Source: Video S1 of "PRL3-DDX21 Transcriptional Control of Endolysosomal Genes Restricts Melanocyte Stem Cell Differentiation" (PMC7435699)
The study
The authors kill the pigment cells (melanocytes) of zebrafish embryos, then test small-molecule phosphatase inhibitors for effects on the stem cell lineage that can replace them. NFN1 is a pro-drug that kills embryonic melanocytes; B4-Rhodanine is an inhibitor of the phosphatase PRL3.

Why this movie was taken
It is a live time-lapse companion to still images from the drug screen. Two panels, labelled in the frames: left, NFN1; right, NFN1 + B4-Rhodanine. Each shows one embryo, in greyscale. In the paper's standard NFN1 assay, wild-type embryos get 20 µM NFN1 with or without 20 µM B4-Rhodanine from 32 to 50 h post fertilization, then the drugs are washed out; it is not stated that this movie used exactly this schedule. Melanocytes contain dark melanin. The text does not say what the bright signal reports, nor the transgenic line (if any), frame interval, start and end times, or scale.

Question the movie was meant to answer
After NFN1 treatment, do pigmented cells appear, where and when, and does this differ between the two treatments?

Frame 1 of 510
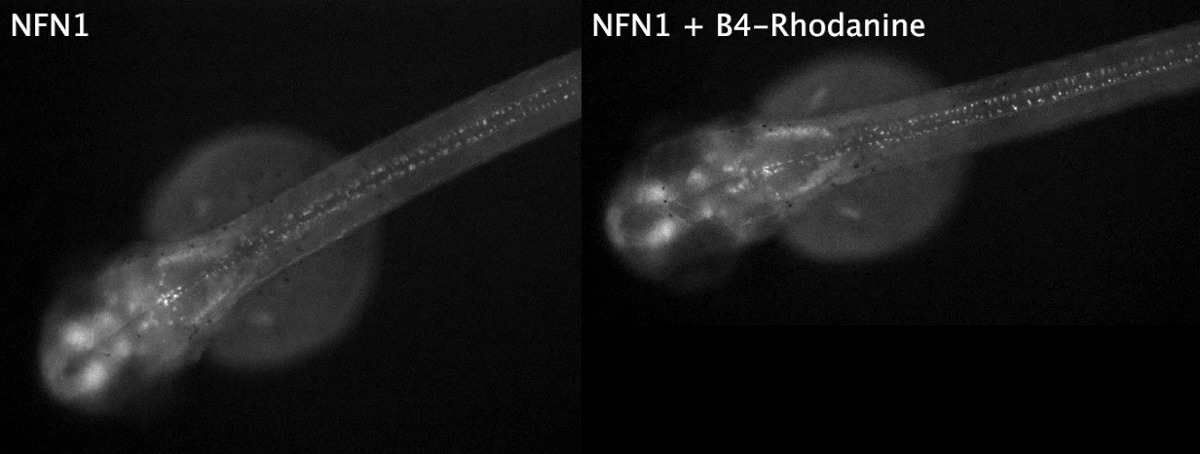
Each panel shows one zebrafish embryo from the dorsal side, with the head, the round yolk and the anterior trunk in view. Embryonic melanocytes normally arise from neural crest cells that migrate out, switch on melanin synthesis and spread as large dark cells over the head, yolk and trunk stripes. Other work shows that some crest-derived cells instead stay unpigmented as melanocyte stem cells near the dorsal root ganglia, and can replace lost pigment cells by migrating out and differentiating. Here NFN1 removes the embryonic melanocytes so that replacement can be followed, and B4-Rhodanine asks whether PRL3 activity influences when or how many cells pigment.

Both embryos are now nearly without melanised cells. The dorsal trunk lacks its usual stripe, and only small dark specks remain along the sides of the head and anterior trunk and over the yolk. These could be melanin debris from dying melanocytes, a few survivors or cells just starting to pigment; one frame cannot separate these.

The bright cells in the hindbrain and in paired rows along the trunk, with a strong forebrain signal, are probably neural, but the reporter is unspecified, so I do not read them as stem cells. The treatments do not yet clearly differ.

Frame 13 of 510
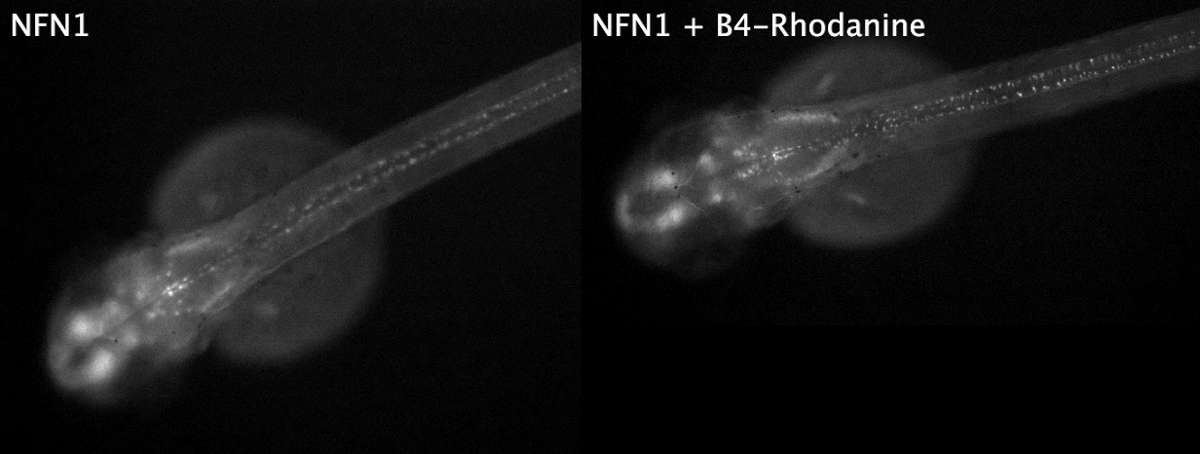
Neither embryo has visibly begun replacing its melanocytes: no new spread, dark cell appears on the head, yolk or dorsal trunk, and the trunk stripe is still missing. If melanocyte stem cells have been activated, they are at a stage this movie cannot show, because a precursor stays invisible here until it makes melanin.

In the NFN1 + B4-Rhodanine embryo, the few dark specks between the forebrain and midbrain keep nearly the same spacing as the whole head shifts. They neither extend processes nor enlarge, so they are held in the tissue. That fits melanin remnants trapped in skin or taken up by other cells, or rounded survivors, better than melanocytes that are differentiating and spreading, though the interval may be too short to exclude slow pigmentation.

The yolk specks in the NFN1 embryo are harder to see, but the embryo has moved and its focus has changed, so I do not read this as clearance. The treatments still do not clearly differ.

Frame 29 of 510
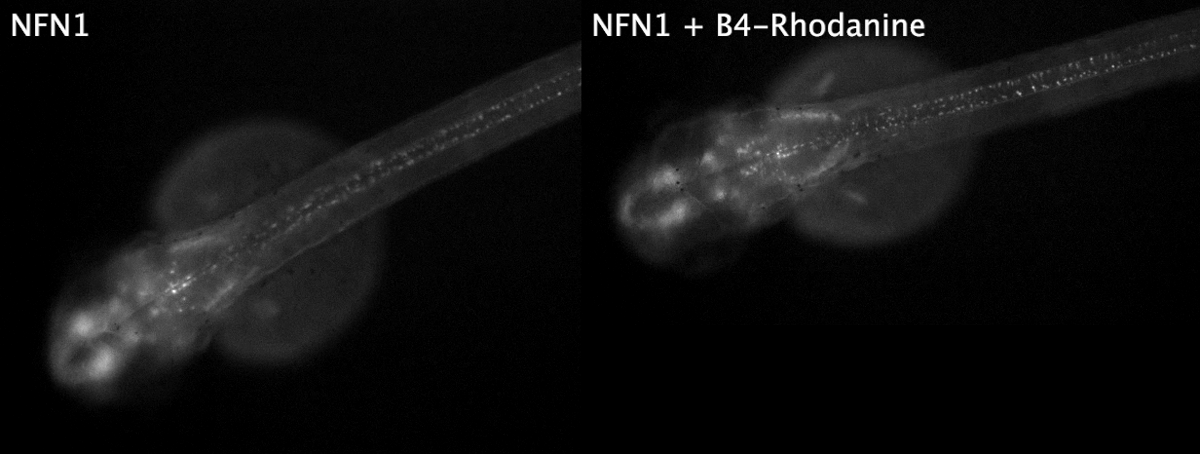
Neither embryo shows convincing melanocyte replacement yet. The dorsal trunk stripe is still absent, and no dark cell has grown into the large, branched form of a spread melanocyte on the head or yolk.

In the NFN1 + B4-Rhodanine embryo, the compact specks between the forebrain and midbrain and behind the head persist in much the same places. Some look slightly more distinct, but the whole image has dimmed and focus varies, so this is not evidence of melanin synthesis. Their persistence still fits trapped melanin or rounded survivors, though slow pigmentation remains possible.

In the NFN1 embryo, small specks are again discernible over the yolk and along the trunk edge, which supports the earlier view that their fading was not clearance. The bright trunk cells keep their paired-row arrangement, with no obvious migration out of the rows. Any stem cell response is therefore still unpigmented or has not begun, and no treatment difference is established.

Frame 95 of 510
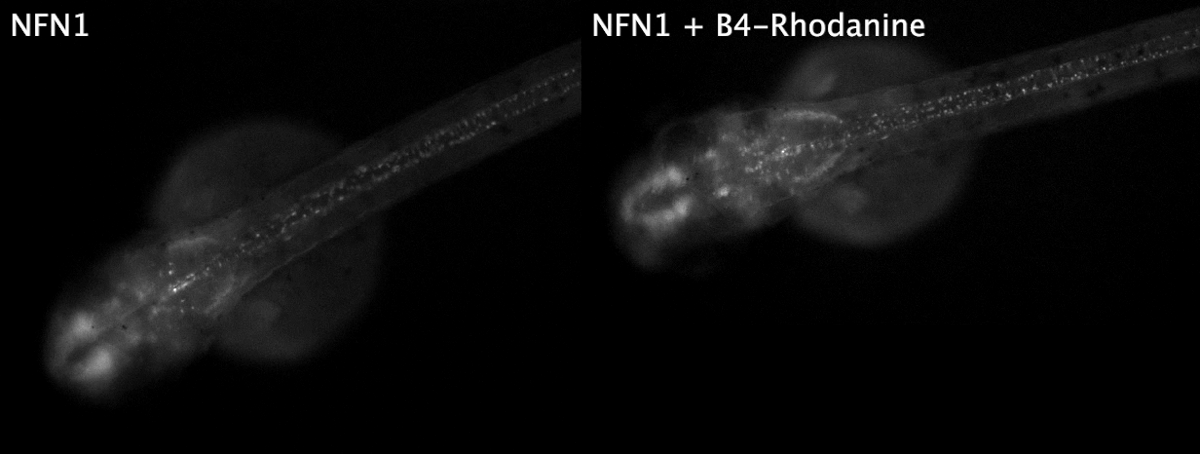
Pigmented cells now seem to be returning in the trunk, most clearly in the NFN1 + B4-Rhodanine embryo. Dark patches broader than the earlier specks become recognisable there from about mid-interval, mainly in the more posterior trunk, first on its flanks and then also between the paired bright-cell rows. They multiply and darken in the same places while the general signal rises and falls, so they probably mark cells accumulating light-absorbing melanin rather than a focus change. Unpigmented precursors were probably already nearby, and melanin synthesis has now made them visible. They could come from melanocyte stem cells or from embryonic precursors that escaped NFN1, and I cannot trace a path out from the dorsal root ganglia.

The NFN1 embryo begins at nearly the same time but with less pigment: one patch beside its rows is visible from about frame 65, and only fainter marks join it. That is a first hint of a treatment difference in extent more than in onset, though with one embryo each and unequal focus it remains provisional. In the B4-Rhodanine embryo, the specks behind the head have become less distinct, unlike the trunk cells, which still fits remnants there, or defocus.

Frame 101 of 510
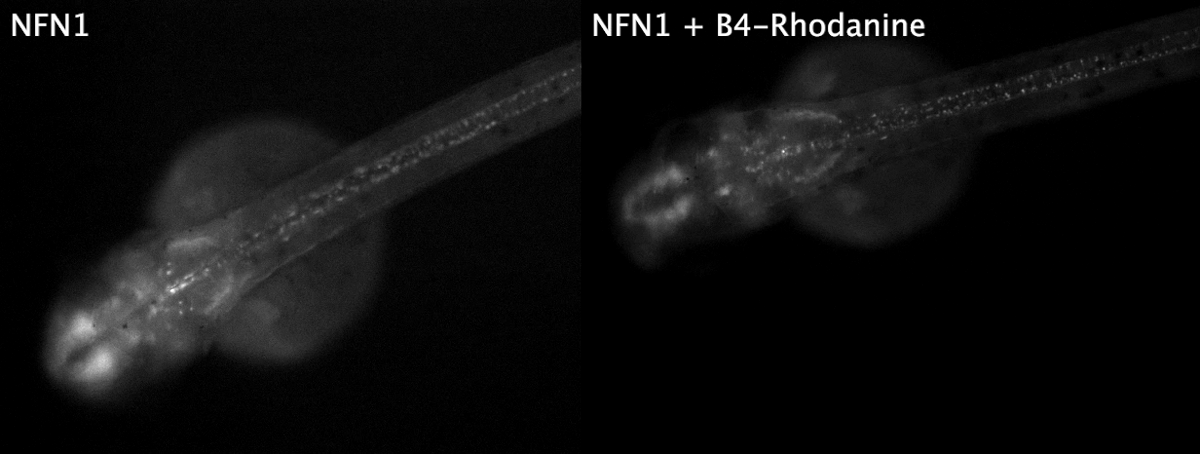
Little new replacement is visible over this short interval. In the NFN1 + B4-Rhodanine embryo, the dark patches flanking the paired trunk rows persist, most clearly posteriorly, as the embryo dims further. That supports cells holding melanin in the trunk rather than a passing focus effect, but they have not yet spread into branched melanocytes or assembled a stripe.

In the NFN1 embryo, the dark marks along the trunk remain sparse. The speck between the forebrain and midbrain stays put, and a small dark spot beside the hindbrain midline becomes clearer, with a fainter one farther to the side. These could be cells beginning to accumulate melanin, but the head brightens and the focal plane shifts at the same time, so existing melanin remnants coming into view are equally plausible. The spots will need to enlarge or extend processes to count as regenerating melanocytes. The earlier hint of stronger trunk pigmentation with B4-Rhodanine still holds, provisionally.

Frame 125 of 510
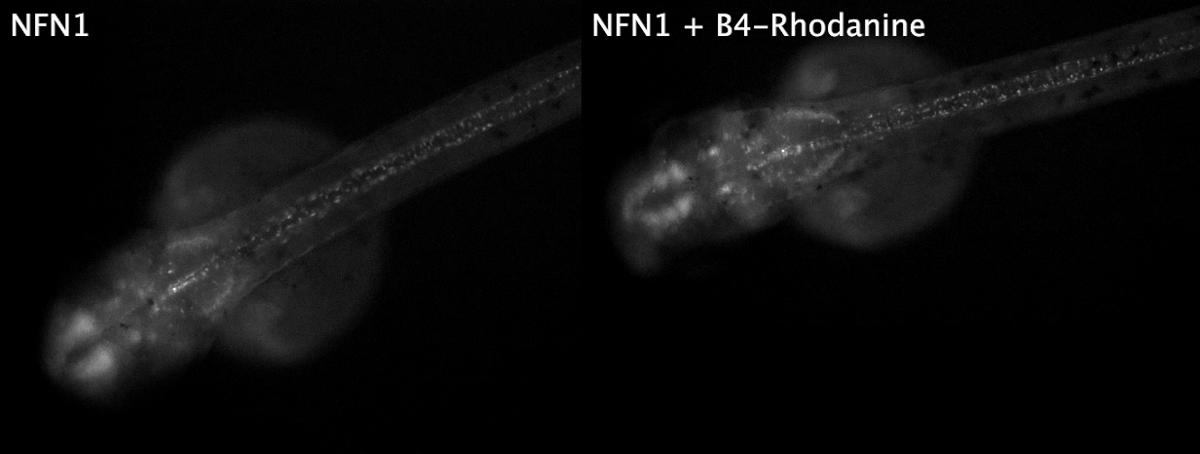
The NFN1 embryo now seems to be making pigmented cells in its head as well as its trunk. The small spot beside its hindbrain midline grows broader and darker step by step, to about twice its earlier area. The speck between forebrain and midbrain changes later and differently, lengthening from a round dot into a short, two-lobed bar. Two marks changing at different times and in different ways are not what a focus shift would give, so both are probably living cells, the first filling with melanin and the second starting to extend processes or spread its pigment. Dark marks along the NFN1 trunk are also more numerous and distinct, mostly posteriorly, although the dimming late in the interval may sharpen them.

In the NFN1 + B4-Rhodanine embryo, the posterior trunk patches darken and several look larger and more angular, as expected if melanocytes are extending processes. They lie on both flanks and also between the paired rows, near the dorsal midline, where NFN1 has almost none. They remain scattered, so no stripe has formed.

Pigmentation is therefore not specific to PRL3 inhibition. Any difference is in timing, place or extent: the B4-Rhodanine trunk still looks ahead, but the gap has narrowed.

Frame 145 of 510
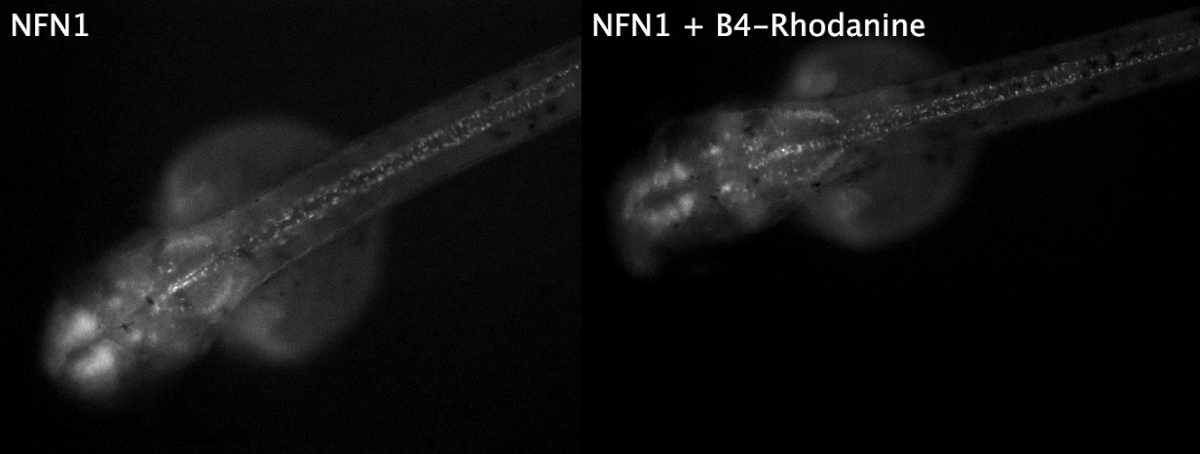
Melanocyte replacement is advancing in both embryos, and some pigmenting cells are now taking on a spread shape. In the NFN1 embryo, the pigment between forebrain and midbrain first parts into two adjoining marks and then, late in the interval, forms an irregular star. That is the form expected when a melanocyte extends processes and melanosomes fill them, so this is probably one living cell redistributing its pigment. The spot beside the hindbrain midline stays dark but grows little. A broader dark patch emerges where hindbrain meets trunk, and marks along the posterior trunk become more distinct.

In the NFN1 + B4-Rhodanine embryo, the posterior trunk cells darken and look more angular, and dark spots become clearer farther forward, at the trunk-yolk border. Their origin remains untraced. This embryo's trunk still has larger, darker cells, but with one embryo each, the lead remains provisional. Neither embryo has rebuilt a continuous stripe.

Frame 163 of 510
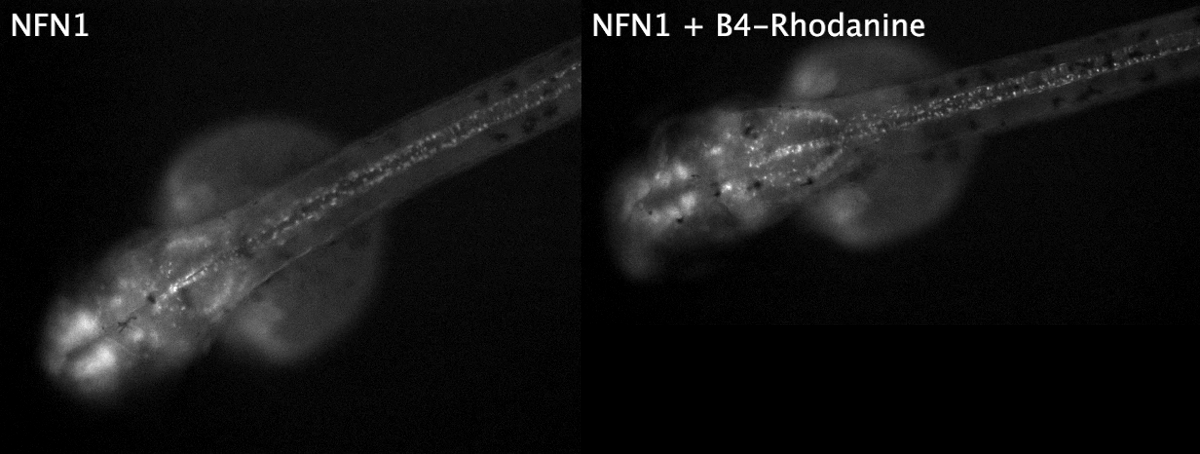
Melanocyte replacement is now reaching the hindbrain region of the NFN1 + B4-Rhodanine embryo. A dark cell becomes recognisable beside the hindbrain early in the interval and then grows darker and broader, while a fainter patch on the opposite side also darkens. Both emerge before the head brightens at the end, and a neighbouring speck barely changes, so melanin accumulation in previously unpigmented cells explains them better than exposure or focus. Farther back, an already dark, elongated cell shortens into a compact spot with little displacement, probably by retracting processes or drawing its melanosomes inward, so cell shape does not advance steadily toward the branched form.

In the NFN1 embryo, posterior trunk cells become larger and darker on both sides of the paired rows, and the cell between forebrain and midbrain keeps its branched shape. The B4-Rhodanine trunk cells persist without clear expansion, so its earlier trunk lead has narrowed further. Neither embryo has formed a stripe.

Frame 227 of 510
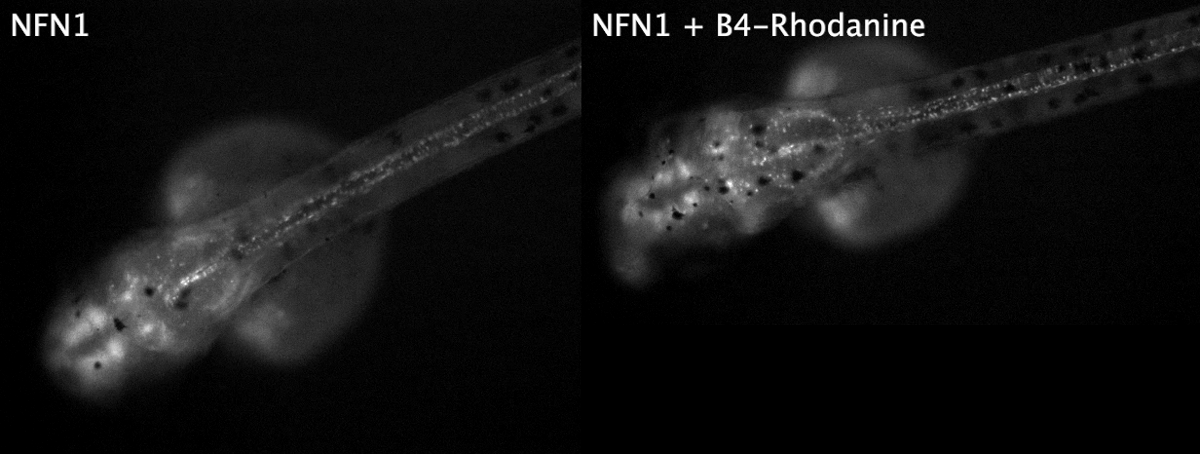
Melanocyte replacement now accelerates over the head, most strongly in the NFN1 + B4-Rhodanine embryo. Dark cells become recognisable one after another across its forebrain, midbrain and hindbrain, and many grow larger and darker; by the end about 13 distinct bodies are dense enough to count, against about seven in NFN1. Because this builds up stepwise before the late brightening, it probably reflects asynchronous melanin synthesis in precursors already scattered there, although contrast affects the count. Dorsal root ganglion stem cells are not an obvious source this far forward, so cranial crest precursors are a possible alternative. In other work, blocking the ErbB signal that establishes these stem cells removes most trunk regeneration but leaves some in the head (PMC2699538).

The NFN1 embryo adds fewer head cells: one darkens over a forebrain lobe, another appears near the lateral edge, and a broad patch beside the hindbrain deepens. Its star-shaped cell compacts into a dense, short-armed body without moving away, probably by retracting processes or gathering melanosomes inward.

Trunk cells darken in both embryos without forming a stripe. The trunks now differ mainly in place: several B4-Rhodanine cells lie between the paired rows, along the dorsal midline of the posterior trunk, whereas NFN1 pigment there stays almost wholly on the flanks. One embryo each still limits this.

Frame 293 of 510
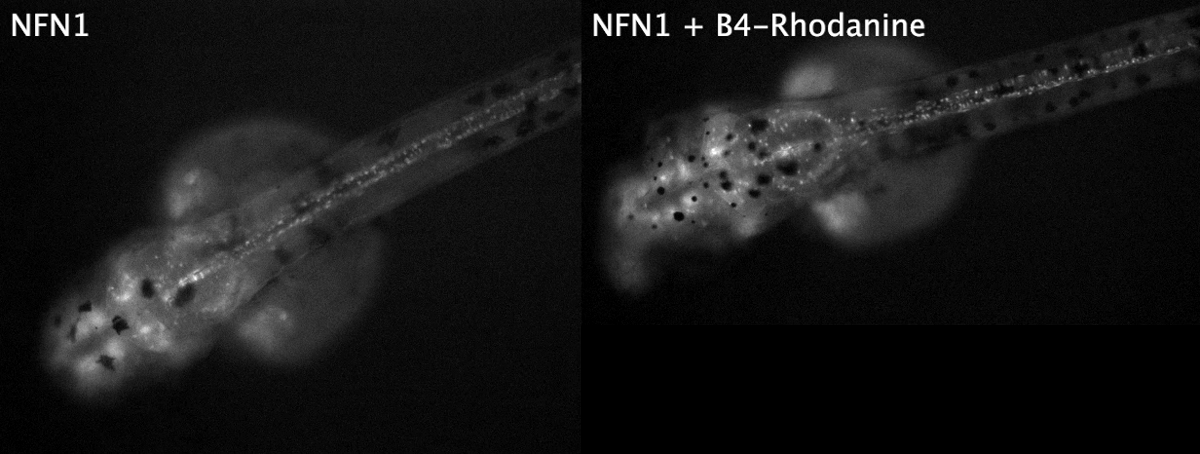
The NFN1 head now gains pigmented area mainly because existing cells expand. The cells over the forebrain and the one between forebrain and midbrain stay compact at first, then become larger and lobed or star-shaped almost together, a little past mid-interval. Over one forebrain lobe, two cells lengthen toward each other, touch for a time and part again, so some of this growth is process extension. So the midbrain-border cell's earlier compaction was reversible. Such quick, near-synchronous expansion suggests melanosomes dispersing outward as well, perhaps under a shared hormonal signal as in other fish melanocytes. The two hindbrain patches enlarge more gradually, better fitting continued melanin synthesis and spreading.

In the NFN1 + B4-Rhodanine embryo, head cells are still more numerous, and many darken and enlarge, yet most remain round. Their melanosomes may be gathered centrally, or the cells may not have spread; the movie cannot attribute this to PRL3 inhibition. Cell number and pigmented area therefore need separate comparison.

New trunk pigment also appears farther forward. In NFN1, dark patches form on both flanks of the anterior trunk. In the B4-Rhodanine embryo, a small dark cell emerges on the dorsal midline just behind the hindbrain, and a flank patch deepens over the yolk. Neither has a continuous stripe.

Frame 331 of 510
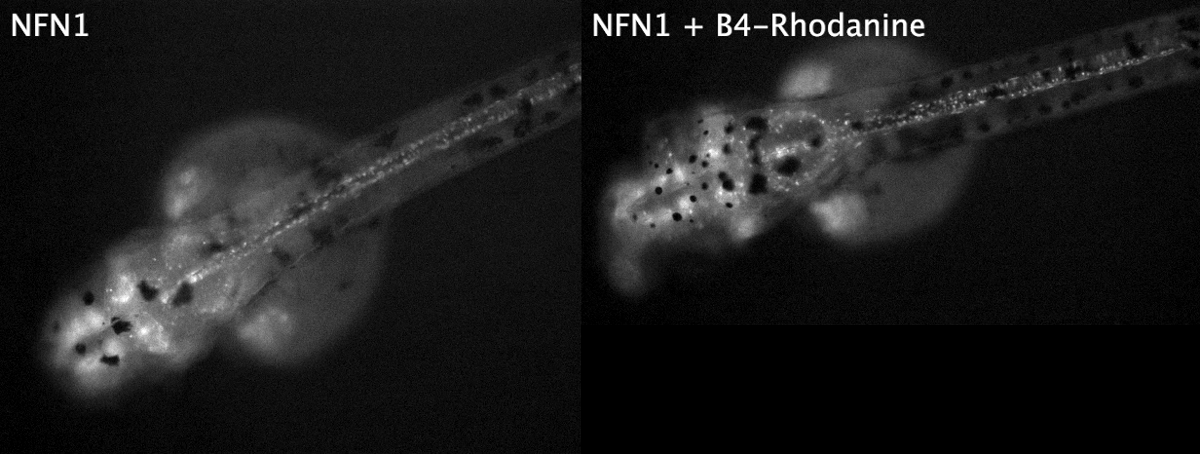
A forebrain melanocyte in the NFN1 embryo now appears to be migrating as well as changing shape. This faint, elongated cell shifts steadily toward the midline by more than its own final diameter while its neighbours hardly move, and it ends compact and dark over the midline. That fits a crawling cell shortening and concentrating its melanosomes better than tissue drift, though shape change could account for part of the shift. The cell over the other side of the forebrain shortens its arms, and another rounds up, but the midbrain-border cell stays lobed. Such mixed behaviour weakens my earlier idea of one shared hormonal signal; local or cell-autonomous control is equally plausible. Beside the hindbrain, one cell becomes broader and more angular.

In the NFN1 + B4-Rhodanine embryo, several hindbrain melanocytes enlarge and darken, and those along the front of the hindbrain meet in a nearly continuous dark bridge. The more numerous cells farther forward stay small and round. Maturation or melanosome dispersion therefore probably differs by region, so drug exposure alone does not explain the round form. On its anterior trunk, the new cell on the dorsal midline darkens and enlarges, while NFN1 shows one cell spanning its rows far back in the trunk. Neither has a continuous stripe.

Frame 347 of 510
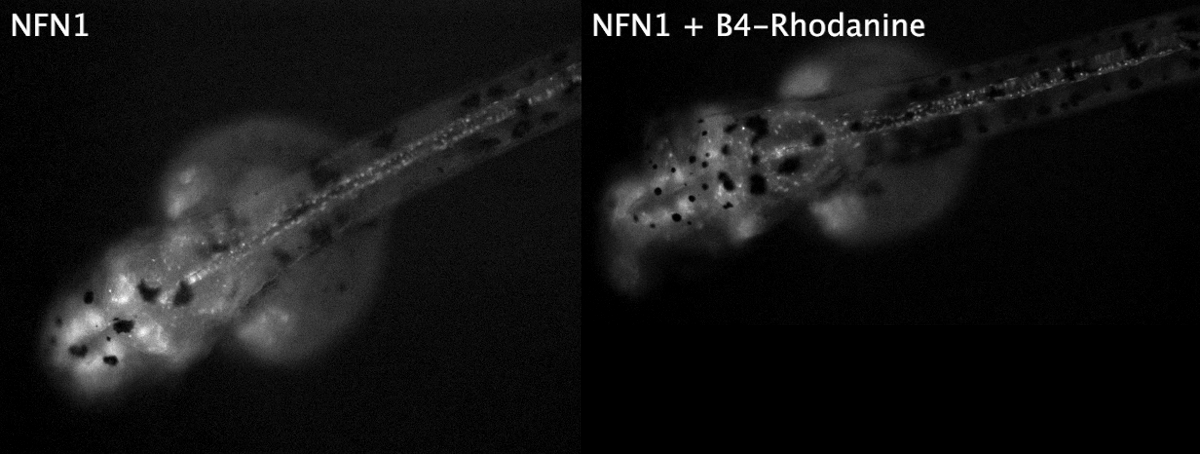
Melanocytes in the NFN1 forebrain are now changing shape in opposite directions. One compact cell broadens into a lobed form, while its lobed neighbour draws in and ends nearly round, and the midbrain-border cell becomes denser. Each stays close to where it was, so melanosomes moving outward or inward, or processes extending and retracting, explain this better than migration. Opposite responses so close together further favour local or cell-autonomous control over one shared hormonal signal. A small dark spot also becomes recognisable between these cells, possibly a newly pigmenting cell, though it is too small to be sure.

In the NFN1 + B4-Rhodanine embryo, the dark bridge across the front of the hindbrain thins and breaks into separate pieces, while the larger cells at its ends stay broad. Retracting processes or melanosome withdrawal could explain this, so loss of pigmented area here need not mean cell loss. The cells farther forward remain numerous and mostly round. On the anterior trunk, the dorsal midline cell behind the hindbrain persists, and a second, smaller dark spot becomes recognisable farther back between the rows, though the late dimming may sharpen it. NFN1 shows no comparable addition on its anterior midline.

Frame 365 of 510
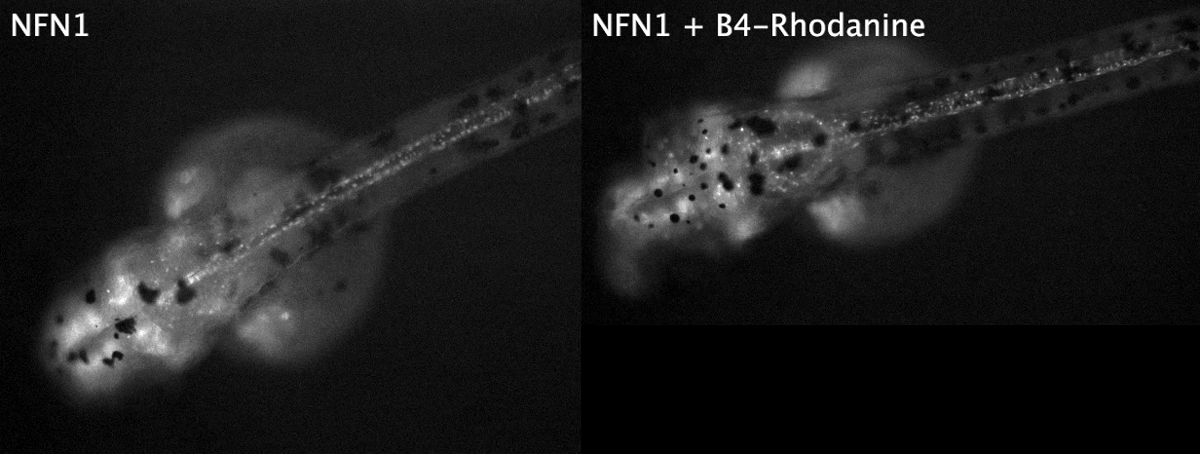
Two NFN1 forebrain melanocytes each become two-bodied, at about the same time. The cell that had just rounded up opens early in the interval into two similar lobes that stay bridged, while the neighbour over the midline resolves into two bodies with a gap opening between them. Rounding followed by two near-equal lobes is what a dividing cell would show. Pigment gathering at two ends of one cell, or two touching cells drawing apart, would look the same without a nuclear or membrane label, so I cannot choose. In later larvae, division of pigmented melanocytes is rare, about 0.1% of observed cells (PMC3098192). The midbrain-border cell becomes more ragged but stays put.

In the NFN1 + B4-Rhodanine embryo, a large melanocyte at the front edge of the hindbrain loses its extension toward the midline and lengthens backward along that edge, probably by withdrawing one process and extending another. A smaller two-lobed cell farther forward quickly becomes round, while most neighbours were round already and stay so. This embryo still has more pigmented head cells. Between the rows of its anterior trunk, further dark marks appear behind the first midline cell, so new pigment is still being added there, although the row is not yet continuous.

